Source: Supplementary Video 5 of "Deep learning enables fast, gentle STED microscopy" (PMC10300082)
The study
The authors train a two-step neural network (UNet-RCAN) to restore noisy STED super-resolution images recorded with short pixel dwell times, and test it on fixed cells, live cells and model membranes.

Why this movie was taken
It tests the method on time-lapse 3D-STED xz (side-view) imaging of a cell-free system: giant unilamellar vesicles (POPC and cholesterol) placed on a supported lipid bilayer (DOPC, DOPE, DOPS) on a coverslip. The exchangeable membrane dye NR4A labels membrane; calcium chloride was added to promote membrane fusion. Three greyscale panels: left, raw STED at 2 µs per pixel; middle, the network's output (computed from fast STED data, not a separate recording); right, STED at 20 µs per pixel, the reference. The paper gives 315 ms per frame at 2 µs and 3.15 s at 20 µs; the printed clock runs from 0.000 to 338.826 s. How the panels were matched in time is not stated. Scale bar 2 µm.

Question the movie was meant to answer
How do the membranes change over time in side view, and how does the network output compare with the raw and reference recordings?

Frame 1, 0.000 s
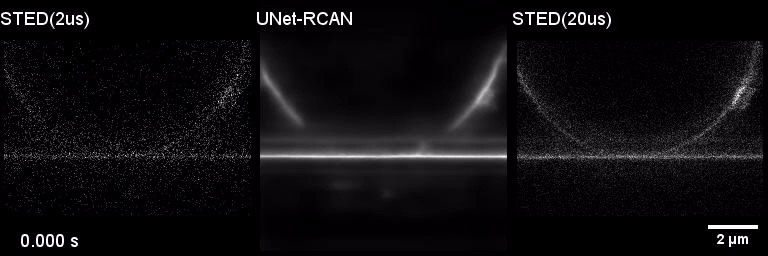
This cell-free system brings two membranes together: a giant POPC/cholesterol vesicle, roughly 10 µm across judging from its curvature, and a flat bilayer on glass containing anionic phosphatidylserine (DOPS). Water between lipid headgroups normally resists close approach. Calcium binds phosphatidylserine, reducing charge and hydration and promoting contact. POPC carries no net charge and POPC bilayers respond little to calcium [PMC9775051], so calcium probably bridges this pair less strongly than two phosphatidylserine membranes. Even so, a closely related preparation with 10 mM calcium went from contact through hemifusion (outer leaflets merged) to full fusion [PMC8651516]. That work read lipid mixing from NR4A's packing-dependent emission; this single-channel movie cannot. NR4A exchanges with dye in solution, which helps sustain long imaging, and stays mainly in outer leaflets.

At the start, the vesicle is intact over the part in view and sits on or very near the bilayer. The 20 µs reference traces both walls curving smoothly down to the continuous flat membrane, where the two can no longer be resolved, so docking, hemifusion and a tiny gap remain indistinguishable. A brighter patch outside one wall is probably a small attached vesicle or membrane fold. The network output restores the upper walls and patch but loses the walls near the bilayer; those gaps are not breaks, because the reference shows membrane there. No open fusion neck is visible.

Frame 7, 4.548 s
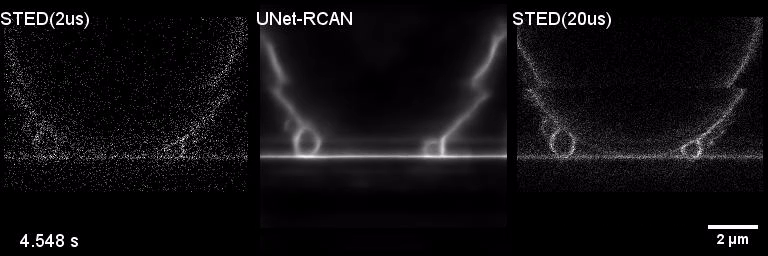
Membrane has gathered in the wedge where the vesicle curves down to the bilayer. By 1.137 s the patch on one wall is gone, and elongated loops lie outside both walls; by 2.274 s the 20 µs reference shows round, hollow profiles on both sides, about 1.1 and 0.8 µm across, still there at 4.548 s. Rounding fits bending energy and tension smoothing loose folds, while calcium probably helps hold them against the bilayer. They could be small vesicles, excess membrane from the vesicle, or cuts through a tube around the contact. Loops become rings within one 1.137 s step, quick enough for floppy membrane either to round up or to shift through the section.

At 4.548 s, both walls step outward at one height, which fits an axial jump during scanning, not rupture. The raw fast data step at the same height, so fast and slow data were probably recorded together and show the same moment. The reference places the rings outside the vesicle; the network recovers them but draws one wall along a ring's outer side, falsely suggesting it lies inside. No fusion opening is visible.

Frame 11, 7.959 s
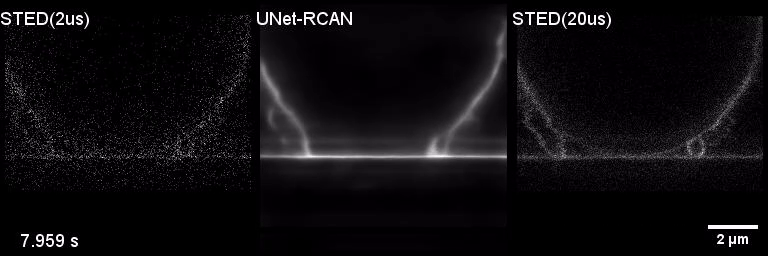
The membrane gathered beside the vesicle is still mobile, and one of the two profiles has changed shape abruptly. Through 6.822 s, the larger ring stays roughly round and about 1 µm across, with faint, changing strands outside the wall above it. At 7.959 s the reference shows no ring, but a narrow loop more than 2 µm long between the wall and the bilayer. The raw fast data outline the same loop, so the change is real and took no more than about one 1.137 s step; the network also loses the ring but recovers only part of the outer strand.

The ring may have joined the loose strand, or a floppy tube or fold may have shifted through the optical section; one plane cannot separate these. Low tension would permit either. The smaller ring remains, probably still held at the contact. The wall step vanished by 5.685 s, supporting a scan jump. The flat bilayer stays continuous, with no visible fusion neck.

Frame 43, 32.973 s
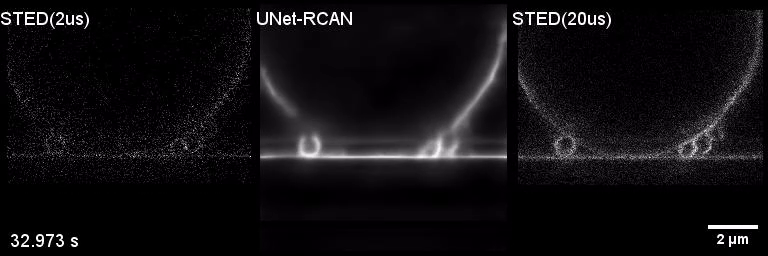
The loose membrane beside the vesicle keeps switching between floppy and compact shapes, and the vesicle stays docked without visibly fusing. On the side that held the narrow loop, the 20 µs reference shows the ring back by 9.096 s, a constricted outline at 11.370 s, a ring again from 12.507 to 18.192 s, then an elongated profile beside a smaller ring from 19.329 to 22.740 s. Mostly one ring is left from 27.288 s, about 0.8 µm across at the end. Its return within one 1.137 s step makes permanent absorption into the strand unlikely. Beside the opposite wall, the ring opens into a loose strand at 10.233 s and closes by 11.370 s; a second ring joins it by 19.329 s, and the pair stays side by side in most views through 32.973 s.

Floppy tubes beading, or separate vesicles sliding around the contact rim, could explain this; one section cannot tell which. The pair's persistence suggests that contact alone, even with calcium, does not quickly merge them.

The network's open-topped ring and interrupted wall are not pores: the reference shows a closed ring with the vesicle wall passing over it.

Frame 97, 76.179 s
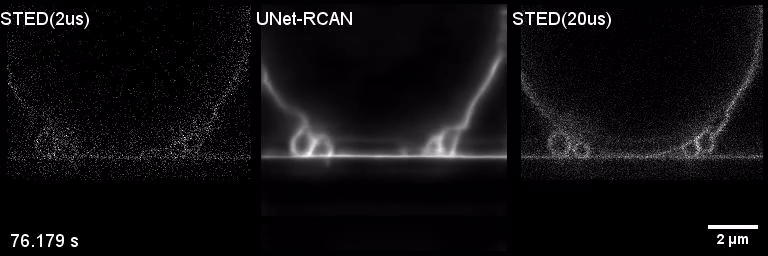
The membrane beside the vesicle keeps exchanging between floppy and compact shapes while the vesicle stays docked. The 20 µs reference shows a long, irregular loop outside one wall by 47.754 s, recurring in most views to 75.042 s but gone at 76.179 s. Low-tension folds or tubes, stirred by thermal motion and drifting through the section, probably explain this better than repeated fusion and fission.

On the same side, a smaller profile appears in the wedge nearer the contact by 53.439 s and is a clear ring by 61.398 s; the final pair measures about 0.9 and 0.6 µm. It may have slid into the wedge or pinched from a tube. Across the contact, the pair of rings is reduced to a single clear ring only briefly, at 60.261 and 68.220 s, and is double again one 1.137 s step later each time. So the rings still show no lasting merger although they touch.

The network recovers both pairs but joins the walls to them; the reference shows the vesicle continuing over the rings toward the contact, with no visible fusion neck.

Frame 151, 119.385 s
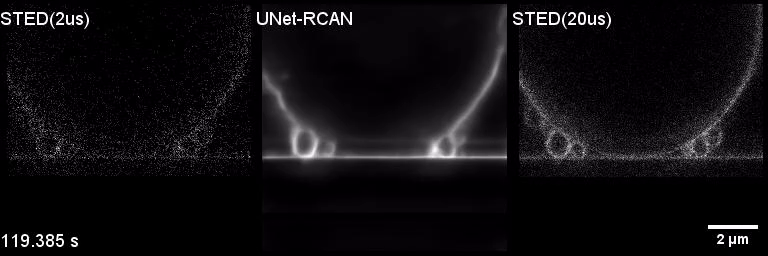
The loose membrane now behaves differently on the two sides of the contact, while the vesicle stays docked. On the side with the 0.9 and 0.6 µm rings, the larger opens into a long loop at 78.453 s and is round again by 79.590 s; after that the reference shows the pair in nearly every view, with a small faint profile coming and going higher along the wall. This persistence supports the inference that touching membranes do not merge quickly here. These rings are probably wedged or calcium-anchored against the bilayer, although a tube running around the contact rim could look equally steady.

Across the contact, an outer partner comes and goes every few seconds beside a steadier ring: it is missing at 83.001 s, back at 86.412 s, missing at 89.823 s, back by 97.782 s and missing at 104.604 s, and a ring sits higher beside the wall at 119.385 s. Profiles drifting through the section would explain this reversibility without repeated fusion.

At the end, the network nearly misses that upper ring, so its absence there is not disappearance. The vesicle outline and bilayer remain continuous, giving no sign of collapse or an open fusion neck.

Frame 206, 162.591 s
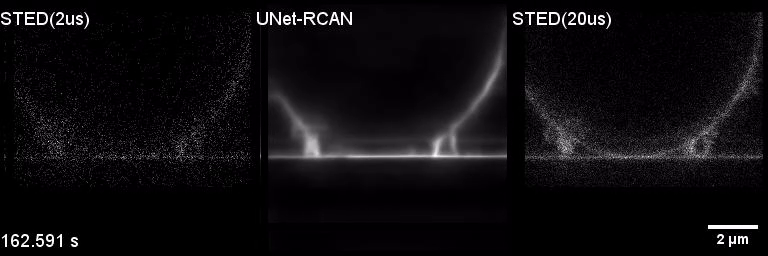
The loose membrane on the formerly steady side of the contact becomes floppy again, while the vesicle stays docked. The 20 µs reference shows an irregular outline outside the wall at 126.207 s and the ring pair back at 127.344 s. From 137.577 s the larger profile lies farther up the wall, sometimes round and sometimes a loop up to 2 µm long (153.495 s), while a small ring stays in the wedge in most views. This pair is therefore not firmly anchored as a unit. A low-tension fold or tube probably fluctuates and shifts through the section, although neighbouring vesicles exchanging places could look similar.

Across the contact, one ring usually remains while its outer partner comes and goes, again without needing fusion.

From 159.180 s the first side holds an unresolved bright clump in the wedge, still there at 162.591 s. Motion during the scan or crumpled membrane could cause this; it does not establish that the rings merged. The network's upright bridges to the bilayer are not fusion necks, because the reference still shows the vesicle's underside curving between the two clumps.

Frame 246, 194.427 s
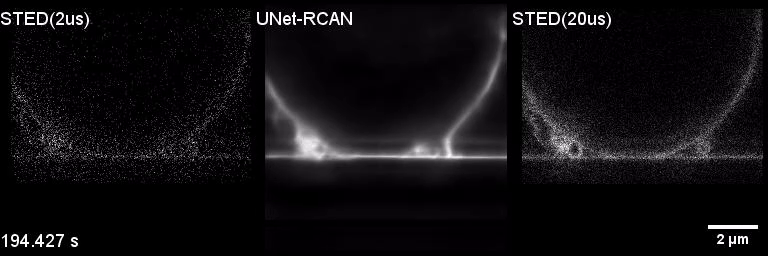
The membrane that had crumpled beside the vesicle rounds up and then becomes floppy again, so the clump at 162.591 s was not a lasting merger. In the 20 µs reference, the clump opens into a ring at 173.961 s, and from 177.372 to 187.605 s a ring about 1 µm across lies beside a smaller partner nearer the contact. The ring measures about 0.7 µm at 188.742 s but about 1 µm again at 191.016 s; by 194.427 s an irregular loop runs up the wall from a clump, with a ring near 0.6 µm at the contact. A closed vesicle would have to shed and regain about half its membrane within seconds to do this, so a vesicle or tube sliding off-centre through the section is much more likely. Across the contact, irregular profiles crowd together and one is left at the end.

The vesicle's base also starts to flatten: from about 170 s its walls meet the bilayer nearly 2 µm apart, where before they touched it almost at a point.

The network recovers the large ring but misses most of the final outer loop. Its upright bridge is again contradicted by the reference, where the vesicle wall passes over the ring. No fusion neck is visible.

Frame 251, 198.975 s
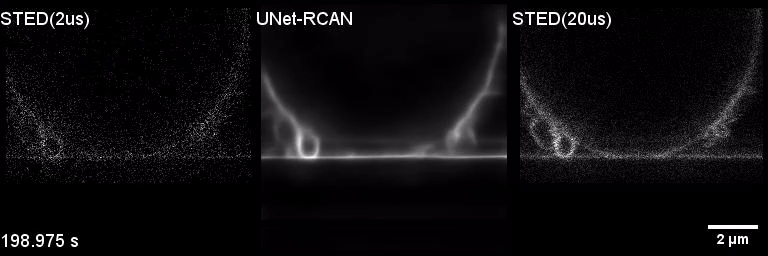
The membrane that was clumped on one side of the contact has opened back into two hollow profiles, again showing that crumpling does not commit it to merging. In the 20 µs reference, the clump persists at 195.564 s and separates into neighbouring rings by 197.838 s. At the end, a ring about 0.9 µm across sits at the bilayer, with an elongated, floppier profile outside it along the wall. Slack membrane rounding up, or shifting through the section, would explain this without fission.

Across the contact, the ring that usually stayed near the bilayer is now inconstant: an irregular outline lies higher along the wall at 196.701 s, a small ring appears at the contact at 197.838 s, and only crumpled loops beside the wall remain at 198.975 s. This membrane is probably not firmly calcium-anchored.

The network recovers the contact ring but only faintly draws its outer neighbour. Its streak crossing the bilayer at 197.838 s is not a pore; the reference shows a ring above continuous membrane. The vesicle remains docked.

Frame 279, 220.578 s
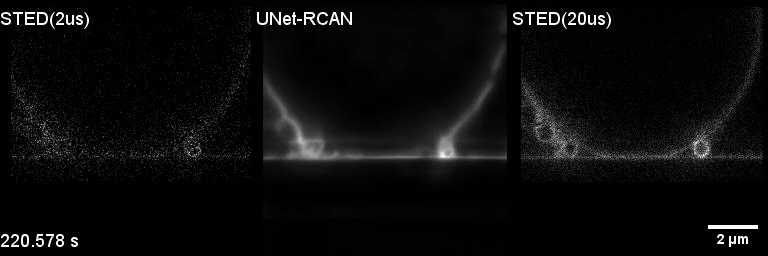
The membrane beside one side of the contact now leaves the optical section completely and returns, which supports mobile vesicles or tubes rather than fusion. In the 20 µs reference, the crumpled loops seen at 198.975 s are gone by 202.386 s, and the vesicle wall runs bare to the bilayer through 209.208 s. An elongated hollow profile is back outside the wall at 210.345 s, and changing, often jagged membrane stays on that wall to 219.441 s, when it lies over 2 µm up. At 220.578 s a closed ring about 0.7 µm across sits at the contact, also visible in the raw fast data. The jagged edges probably record motion between scan lines, and the ring may be the same membrane or a different vesicle.

With the wall bare, the vesicle's own change is clear: its flat contact is now 2 to 3 µm wide and the wall meets the bilayer at a visible angle, as when an adhering vesicle spreads.

Across the contact, a compact profile near the bilayer keeps its floppier outer neighbour; both are irregular at the end. The network's cut-off wall and low arch at 217.167 s do not show rupture or fusion: the reference wall continues to the contact, and the vesicle remains docked.

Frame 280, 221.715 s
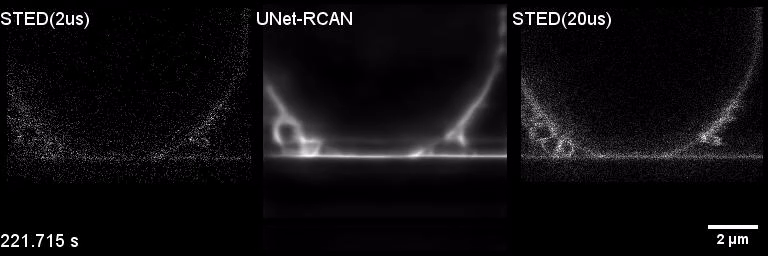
The membrane ring at the contact does not stay put. One 1.137 s clock step later, the 20 µs reference shows no closed ring there. A small crumpled patch lies against the outside of the vesicle wall, about half a micrometre higher, and the wall below it runs bare to the bilayer. The raw fast data show the same new position, so the change is real and was complete within about one step.

A free 0.7 µm vesicle in water could diffuse about a micrometre in this time, so weak tethering and thermal motion are enough; a tube or fold shifting through the section would look similar. Neither requires bursting or fusion.

Across the contact, two irregular profiles remain, and the network rounds the outer one into a clear ring. Its forked wall on the changed side is not a fusion neck: the reference shows the patch outside a continuous, still-docked vesicle.

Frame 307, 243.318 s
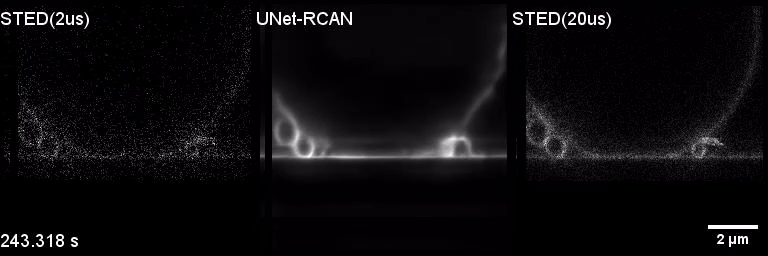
The membrane on the changeable side of the contact moves over much of the vesicle's outer surface, not just the rim. In the 20 µs reference, the crumpled patch sits nearly 2 µm above the bilayer at 225.126 s and about 3 µm up at 227.400 s, and the wall is bare at 228.537 s. At 231.948 s a small ring at the contact and a patch over 3 µm up are visible together, so there is more than one object or one long tube crossing the section twice. At 239.907 s a jagged profile is back below 1 µm, and the interval ends with a ring at the contact and a loose strand reaching outward. This membrane stays close to the wall, so it is probably tethered or weakly adherent.

Across the contact, up to three profiles crowd together at 225.126 s, but two distinct rings, each roughly 0.8 to 0.9 µm, remain in view at the end. Repeated crowding without lasting merger again suggests that contact alone rarely causes fusion.

The vesicle keeps spreading, its flat contact now about 3 µm wide. The network turns the final ring and strand into one arch below an interrupted wall; the reference shows no open fusion neck.

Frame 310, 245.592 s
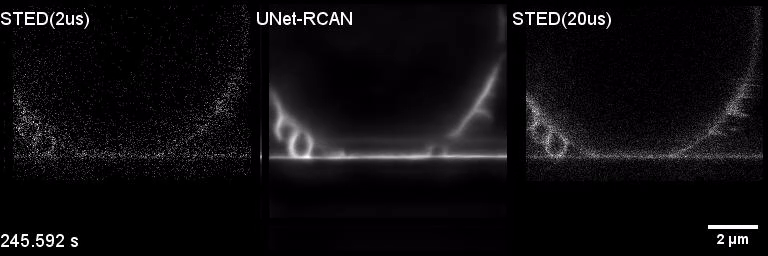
The membrane on the changeable side is spread along the vesicle's outer surface and is not one compact object. At 244.455 s the 20 µs reference shows the small ring still at the contact while a jagged patch sits about 3 µm up the wall, with a thickened wall between them. By 245.592 s the ring is gone, and ragged strands project from the wall between about 1 and 3 µm up. Either several objects share this surface, or a long, floppy tube runs along it and crosses the section repeatedly. The comb-like edges probably record its motion between scan lines.

Across the contact, two rings still touch; the lower one is about 0.9 µm tall and the upper one smaller, with no sign of merging.

The network recovers one strand as a curved branch, but its cut-off wall and low bump at the contact are not a rupture or neck: the reference wall reaches the bilayer.

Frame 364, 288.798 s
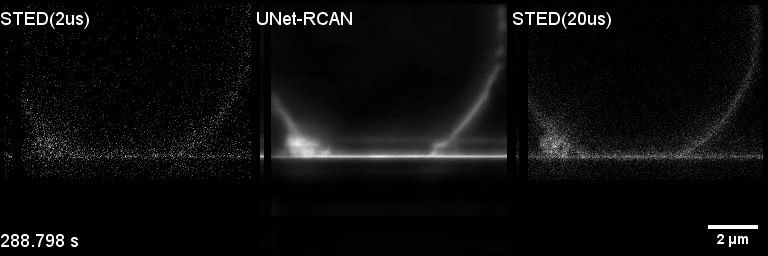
The vesicle goes on spreading while loose membrane comes and goes on both sides. On the changeable side, the 20 µs reference shows ragged membrane mostly 1 to 2 µm up the wall through 277.428 s, and a separate 0.6 µm ring at the contact in several views up to 263.784 s. The wall is bare at 281.976 s, a bright compact patch lies near the contact at 284.250 s, and the wall is bare again at 288.798 s. Drift through the section explains these returns better than absorption.

Across the contact, the paired rings stay distinct through 260.373 s. A single ring, about 1 µm across, is clear from 268.332 to 271.743 s, two reappear at 272.880 s, one large ring returns at 275.154 s, then smaller profiles crumple into a filled clump about 1 µm across by 288.798 s. Such quick reversals argue that the single ring and the clump are different cuts or crowding, not merger.

The flat contact widens to between 3 and 4 µm, with a clear angle between wall and bilayer at both edges.

The network renders the 259.236 s ring as a solid wedge and cuts the wall at 274.017 s; the reference shows neither fusion nor rupture.

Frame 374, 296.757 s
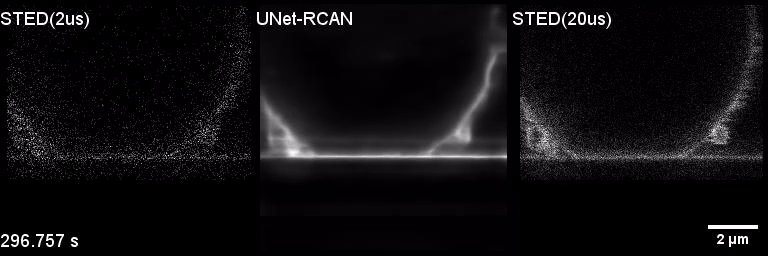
The membrane in the clump reopens, so its filled appearance at 288.798 s was not a merger. In the 20 µs reference, a ring about 0.7 µm across is clear at the contact from 289.935 to 292.209 s, with a ragged profile outside it. They blur by 294.483 s, and a ring reappears higher beside the wall by 295.620 s. Slack membrane crumpling and rounding, or moving through the section, would explain this without fusion.

Across the contact, the wall stays bare through 295.620 s, then within one 1.137 s step a compact patch about 0.7 µm across appears outside it, nearly 1 µm above the bilayer. The network also draws a bump there, supporting a real arrival, probably drifting membrane. The vesicle wall looks serrated too, so lateral shaking or scan jitter may contribute to the comb-like edges on the loose membrane.

The network's forked foot at 289.935 s is not a fusion neck: the reference shows a single wall reaching the bilayer at the edge of the widened flat contact, and the vesicle remains docked.

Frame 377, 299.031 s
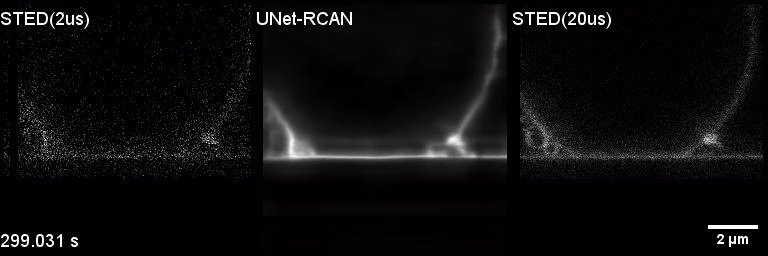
The loose membrane on the steadier side has resolved again into two touching but distinct compartments, further evidence that its blurring is reversible and not merger. In the 20 µs reference, the single ring at 296.757 s stays hollow, and by 299.031 s it measures about 0.9 µm, with a partner near 0.5 µm in the wedge below it. The partner emerges from a haze already present, so it probably slowed or moved into the section; pinching off from a tube is possible but not shown.

Across the contact, the newly arrived patch remains on the wall, flattening by 297.894 s, then becoming a compact bright spot about 0.7 µm above the bilayer. The raw data also show it, so it is probably a crumpled or edge-on vesicle weakly stuck to the wall. The vesicle wall is smooth again, so its serration was probably brief shaking or scan jitter.

The network stands the spot on two legs, but the reference shows a single wall reaching the bilayer, with no fusion neck.

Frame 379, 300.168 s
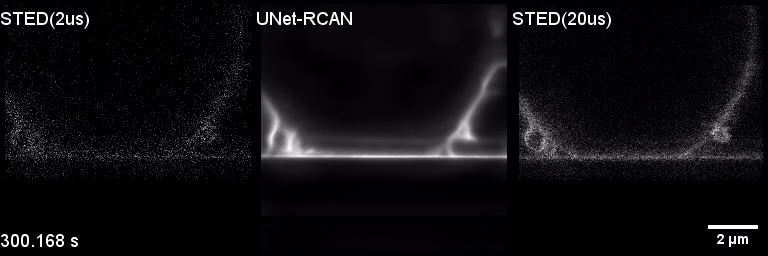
The compact membrane spot on the changeable side has opened into a small hollow profile, so it was probably a vesicle or tube seen crumpled or near its edge, rather than membrane being absorbed into the vesicle wall. In the 20 µs reference it is now about 0.7 µm across, has shifted roughly half a micrometre up and outward, and still lies against the wall's outer face. That is within reach of thermal motion while weakly attached.

Across the contact, the larger ring rounds up at about 0.8 to 0.9 µm, but its small partner is no longer distinct in the wedge. It probably blurred or left the section again. The larger ring has not grown measurably, so merger is not indicated, although a membrane this small would add little to its size.

The network draws a forked foot and bends the upper wall sharply outward; the reference instead shows one smooth wall continuing upward and down to the bilayer, with the vesicle still docked and no visible fusion neck.

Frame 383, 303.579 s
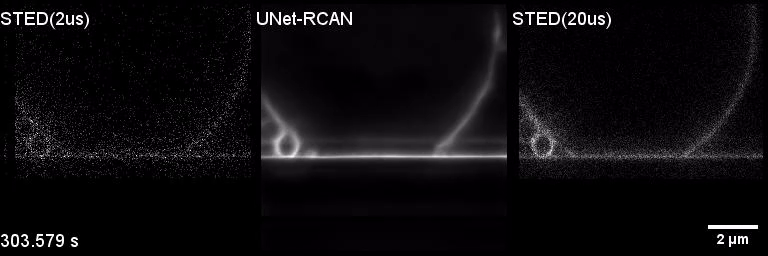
The loose membrane on the steadier side has dropped back into the wedge, while the changeable side has lost its attached membrane from view again. In the 20 µs reference, the ring leans and stretches toward the contact at 301.305 s. A small crumpled profile lies at the contact at 302.442 s with a hollow outside it, and by 303.579 s one round ring about 0.9 µm across rests at the bilayer. The original ring may have slid down, or a neighbour may have replaced it; its nearly unchanged size gives no sign of merger.

Across the contact, the patch stays on the wall through 302.442 s, with a small strand over 2 µm up, then the wall is bare. Drift out of the section is likely, given earlier returns. Absorption cannot be excluded: a 0.7 µm vesicle would add only about 0.5% to the large vesicle's area.

The network now matches the reference's closed ring and smooth bare wall, but omits the wall passing over the ring. The vesicle remains docked.

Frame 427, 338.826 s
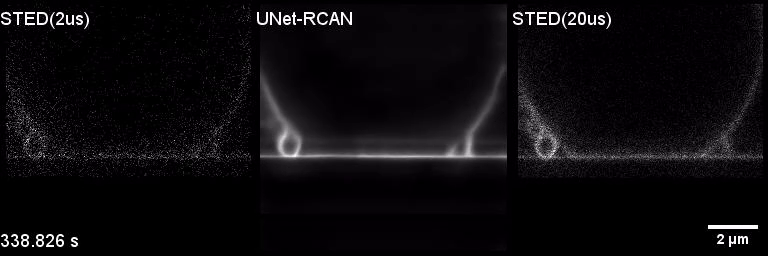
Over the last 35 s, the vesicle spreads further on the bilayer. Its flat contact, about 4.4 µm wide around 300 s, averages about 5 µm over the last 27 s, and the walls meet the bilayer at roughly 40 to 50° while the vesicle's radius stays near 4.9 µm. A section shifting through a sphere resting at a point cannot produce such an angle, so real spreading is likely. Strengthening adhesion, perhaps through calcium, or falling tension could drive it; neither is measured.

On the steadier side, the reference shows a bright compact spot at 309.264 s, then from 311.538 s a ring about 0.9 µm across that crumples at 324.045 and 329.730 s and reopens. A vesicle or tube trapped in the wedge would behave this way. Across the contact, ragged membrane is back on the wall by 304.716 s, making absorption less likely, and from 311.538 s a faint hollow profile stays in the wedge.

The network's outer upright there matches real membrane in the reference, the outer face of that profile; the vesicle wall reaches the bilayer inside it, so it is not a neck. Calcium has produced no visible open fusion in this section over 339 s, although hemifusion and lipid mixing remain untested.

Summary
A neutral giant vesicle rests on a glass-supported bilayer containing anionic phosphatidylserine. Calcium can reduce charge and hydration barriers at such contacts, although the vesicle's neutrality may limit bridging. The vesicle stays docked throughout 0–338.826 s with no visible open fusion neck, but hemifusion remains untested.

Two things change. The vesicle spreads: until about 170 s it meets the bilayer almost tangentially, then a flat contact grows to about 2 µm (near 195 s), 3 µm (near 235 s) and 5 µm (314–339 s), while its radius stays near 4.9 µm. Around this contact, loose membrane keeps changing. Hollow profiles, mostly 0.6–1 µm, appear by 2.274 s and alternate with elongated loops (7.959 s), pairs (119.385 s) and crumpled clumps (162.591 s, 288.798 s) that later reopen, often within one 1.137 s step. One side is bare from 202.386 to 209.208 s; patches later appear up to 3 µm up that wall. Weakly attached vesicles, tubes or folds, stirred thermally and crossing the optical section, probably explain this better than repeated fusion and fission.

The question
The movie answers partly. The membranes remain docked, the contact widens and rim membrane rearranges reversibly, but one section cannot distinguish vesicles from tubes, or shape change from drift of the loose membrane.

The network recovers the bilayer, upper vesicle walls and many rings from sparse raw data, agreeing well with the reference for the steadier-side rings at 119.385 and 338.826 s. It fails most where membranes crowd: it omits lower walls (0.000 s), fills or distorts profiles (220.578 and 296.757 s) and draws false legs to the bilayer (299.031 s), whereas the reference shows continuous walls; at 338.826 s its outer upright is real membrane in the wedge. The raw and reference panels share a scan jump at one height (4.548 s) and match far better at the same clock time than one step apart, so they were probably recorded together and most mismatches are network errors. New reference views every 1.137 s do not fit a 3.15 s scan, if the clock is right.

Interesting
1. Touching rings stay distinct, and clumps reopen (195.564–197.838 s). Calcium contact may be insufficient for rapid merger here, yet a closely related preparation with 10 mM calcium hemifused and then fused [PMC8651516]; moderate confidence, because tubes could mimic pairs. Test with rapid volumetric imaging, two-channel NR4A or non-exchanging lipid dyes for hemifusion and content dyes for pores, varying calcium and phosphatidylserine.

2. Loose membrane recurs at the rim and along the outer wall. The wedge may trap it because it can adhere to two surfaces; moderate confidence in recurrence, low in mechanism. Track differently labelled small vesicles with and without calcium or a calcium chelator, and bleach one profile to see whether it connects to the wall, using a non-exchanging dye.

3. The contact widens from nearly a point to about 5 µm, with an angle between wall and bilayer that no section through a point-resting sphere would show; high confidence in spreading, low in cause. Adhesion may strengthen, or tension may fall through deflation. The contact zone stays about 1.4 times brighter than the bare bilayer as it grows, which argues weakly against a wide hemifused zone, since NR4A labels mainly outer leaflets. Measure contact area in full volumes, alongside tension by micropipette or fluctuation analysis, at different calcium levels and osmotic pressures.

